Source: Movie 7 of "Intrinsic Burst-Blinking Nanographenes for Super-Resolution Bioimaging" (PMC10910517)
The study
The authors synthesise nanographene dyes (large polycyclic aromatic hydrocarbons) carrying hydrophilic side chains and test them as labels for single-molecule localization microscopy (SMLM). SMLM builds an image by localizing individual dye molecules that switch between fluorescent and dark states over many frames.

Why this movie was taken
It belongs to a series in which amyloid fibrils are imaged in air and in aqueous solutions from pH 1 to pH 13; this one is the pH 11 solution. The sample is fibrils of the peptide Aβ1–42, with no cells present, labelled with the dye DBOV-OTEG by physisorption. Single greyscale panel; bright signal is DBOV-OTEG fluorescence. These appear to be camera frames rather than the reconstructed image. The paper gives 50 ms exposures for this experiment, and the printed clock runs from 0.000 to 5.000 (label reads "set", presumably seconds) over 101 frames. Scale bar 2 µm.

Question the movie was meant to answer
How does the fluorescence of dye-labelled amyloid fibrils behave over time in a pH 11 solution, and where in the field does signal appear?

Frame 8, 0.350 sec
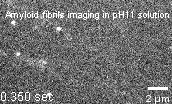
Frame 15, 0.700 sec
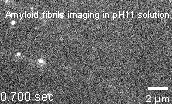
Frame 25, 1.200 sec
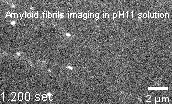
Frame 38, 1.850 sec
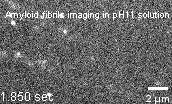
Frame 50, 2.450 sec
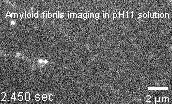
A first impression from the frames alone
The two probable fibrils host bursts of different duration. Seen: the three brightest bursts on the diagonal (0.35, 1.20, 1.85 s) each last about one exposure, perhaps two for the 1.20 s event, and sit at three different places. Bursts on the row and patch often last 0.3 s or longer, and several sites relight. Both fibrils share solution, camera and probably similar illumination. Inference: dye may bind differently on the two, through a different polymorph, bundle thickness, local charge at pH 11 or distance from the surface. Brief scattered events suit transient binding, while long re-used sites suit adsorbed blinking molecules, so both mechanisms could operate in one field. Event numbers are small.

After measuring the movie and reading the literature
Fibril flash-length difference is undersampled and caption-hidden
All three bright dye flashes on the uncovered part of one amyloid fibril last a single camera exposure, but a spot in line with it behind the movie's caption stays lit for about 10 exposures, so five seconds of film do not show that the two fibrils hold dye differently.

The claim needs three things: that burst lengths differ between the two fibrils, that the difference belongs to the fibril and not to a few sites, and that it repeats. The first is not established, the second came out against it, the third is inconsistent. The tests of cause (free dye, laser power, structure) cannot be run on these files.

What is seen is real. Three of three bright bursts on the uncovered diagonal fill one exposure and vanish in the next, and 11 of 15 row events last longer.

The visible diagonal alone leans towards the claim: p=0.08 with 3 v 15 events, p=0.028 with fainter events included, and as low as 0.0045 one-sided. But the caption covers part of what appears to be the same fibril. A straight line through the visible part reaches a spot at (41,17), under 'fibrils'. Scored with the same detector in letter-free pixels, that spot gives bursts of 2 and 10 frames at the high threshold and of 7, 3, 3 and 10 at the low one, while control windows along the caption give none. Including them leaves p=0.30 and 0.42. That the spot is on this fibril is inferred: a random spot there would lie this near the line about 9% of the time. On the row, one site averages 2.1 frames and the rest 7.6 (p=0.008, post hoc), so sites on one fibril differ as much as the fibrils do.

In four other movies, none shows a difference at both thresholds. Two do at the high threshold, and these count against me: pH 13 (p=0.028) and pH 7 (p=0.0044), each with longer bursts on the brighter stretch. Several overlapping emitters would produce that, but I could not separate this from a real effect of bundle thickness.

Two binding mechanisms are not needed. In air, where dye cannot come from solution, bright bursts last 2-19 frames (14 events) and 5 of 29 at the low threshold last one frame. The fibrils were grown with dye, dried and washed. That this is intrinsic blinking of adsorbed dye is an inference from these facts.

The paper pools photon counts per pH and shows no burst durations on fibrils. The nearest known work mixes intrinsic blinking and transient binding for thioflavin T on fibrils.

Conclusion: three real one-frame bursts; no supported difference between the two fibrils in this one movie, though a modest one is not excluded.

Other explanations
1) Fibril-level difference in dye binding (polymorph, charge, bundle thickness): about 8%. For: 3 of 3 visible bright bursts are one frame; pH 7 left v right p=0.0044. Against: caption events remove the contrast; 0 of 4 other movies hold at both thresholds. Fibril structure was never measured. 
2) Transient binding on the diagonal, adsorbed blinking on the row: about 4%. For: three bursts at three places; the mixture is published for ThT. Against: washed and dried sample; one-frame bursts also in air (5 of 29). Untestable here: needs free-dye and laser-power series. 
3) More emitters, hence overlapping bursts, on brighter stretches: contributes to the best explanation. The patch is brighter (ridge 33-95 v 8.5-23); at pH 7 the brighter left stretch and at pH 13 the brighter upper fibril have longer events at the high threshold. Not separated from rival 1 by any test I could run. 
4) Illumination or focus: about 5%. Local backgrounds 95 v 86 and burst amplitudes 80-124 v about 100-137 argue against a large effect. 
5) Noise or splice for the three bursts: excluded.

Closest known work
Nearest, opened (passages): PMC11299178, self-blinking thioflavin T on alpha-synuclein fibrils, intrinsic blinking and transient binding mixed when washing is poor (33 v 37-38 ms). Same two-mechanism idea; other dye and protein, and preparations rather than neighbouring fibrils are compared. 
PMC10910517 (source, opened): same dye and sample, no per-fibril durations. 
PMC12723734 (opened, passages): Nile blue on curli, relaxation times 23 and 482 ms, possible multiple binding modes; transient-binding regime. 
PMC10100569 (opened, passages): prion fibril types differ in brightness and growth, not burst duration. 
PMC10821931 (opened, passages): widely dispersed on/off durations of ordinary single dyes. 
PMC12491066 (not opened, listing only): probes recognising fibril polymorphs. 
What is left as new: only a per-fibril comparison of this dye, which these data do not support.

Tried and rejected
Six linking settings and two in a check: direction stable, significance not. The (61,15) spot, lit about 44 frames behind 'fibrils', lies about 12 px off the line and was not used. The burst at (13,22), frames 3-58, is on no traced fibril. Spots at (31,8) and (13,5) are 3-4 px off the line and were not counted. My first caption score used a looser trace threshold than the detector; it was replaced by the same detector with letter pixels masked, which weakened the caption effect (p 0.64 to 0.30). Frame 25 spot elongation: no shift of a steady spot. Cannot be run: laser-power, free-dye and atomic-force tests.

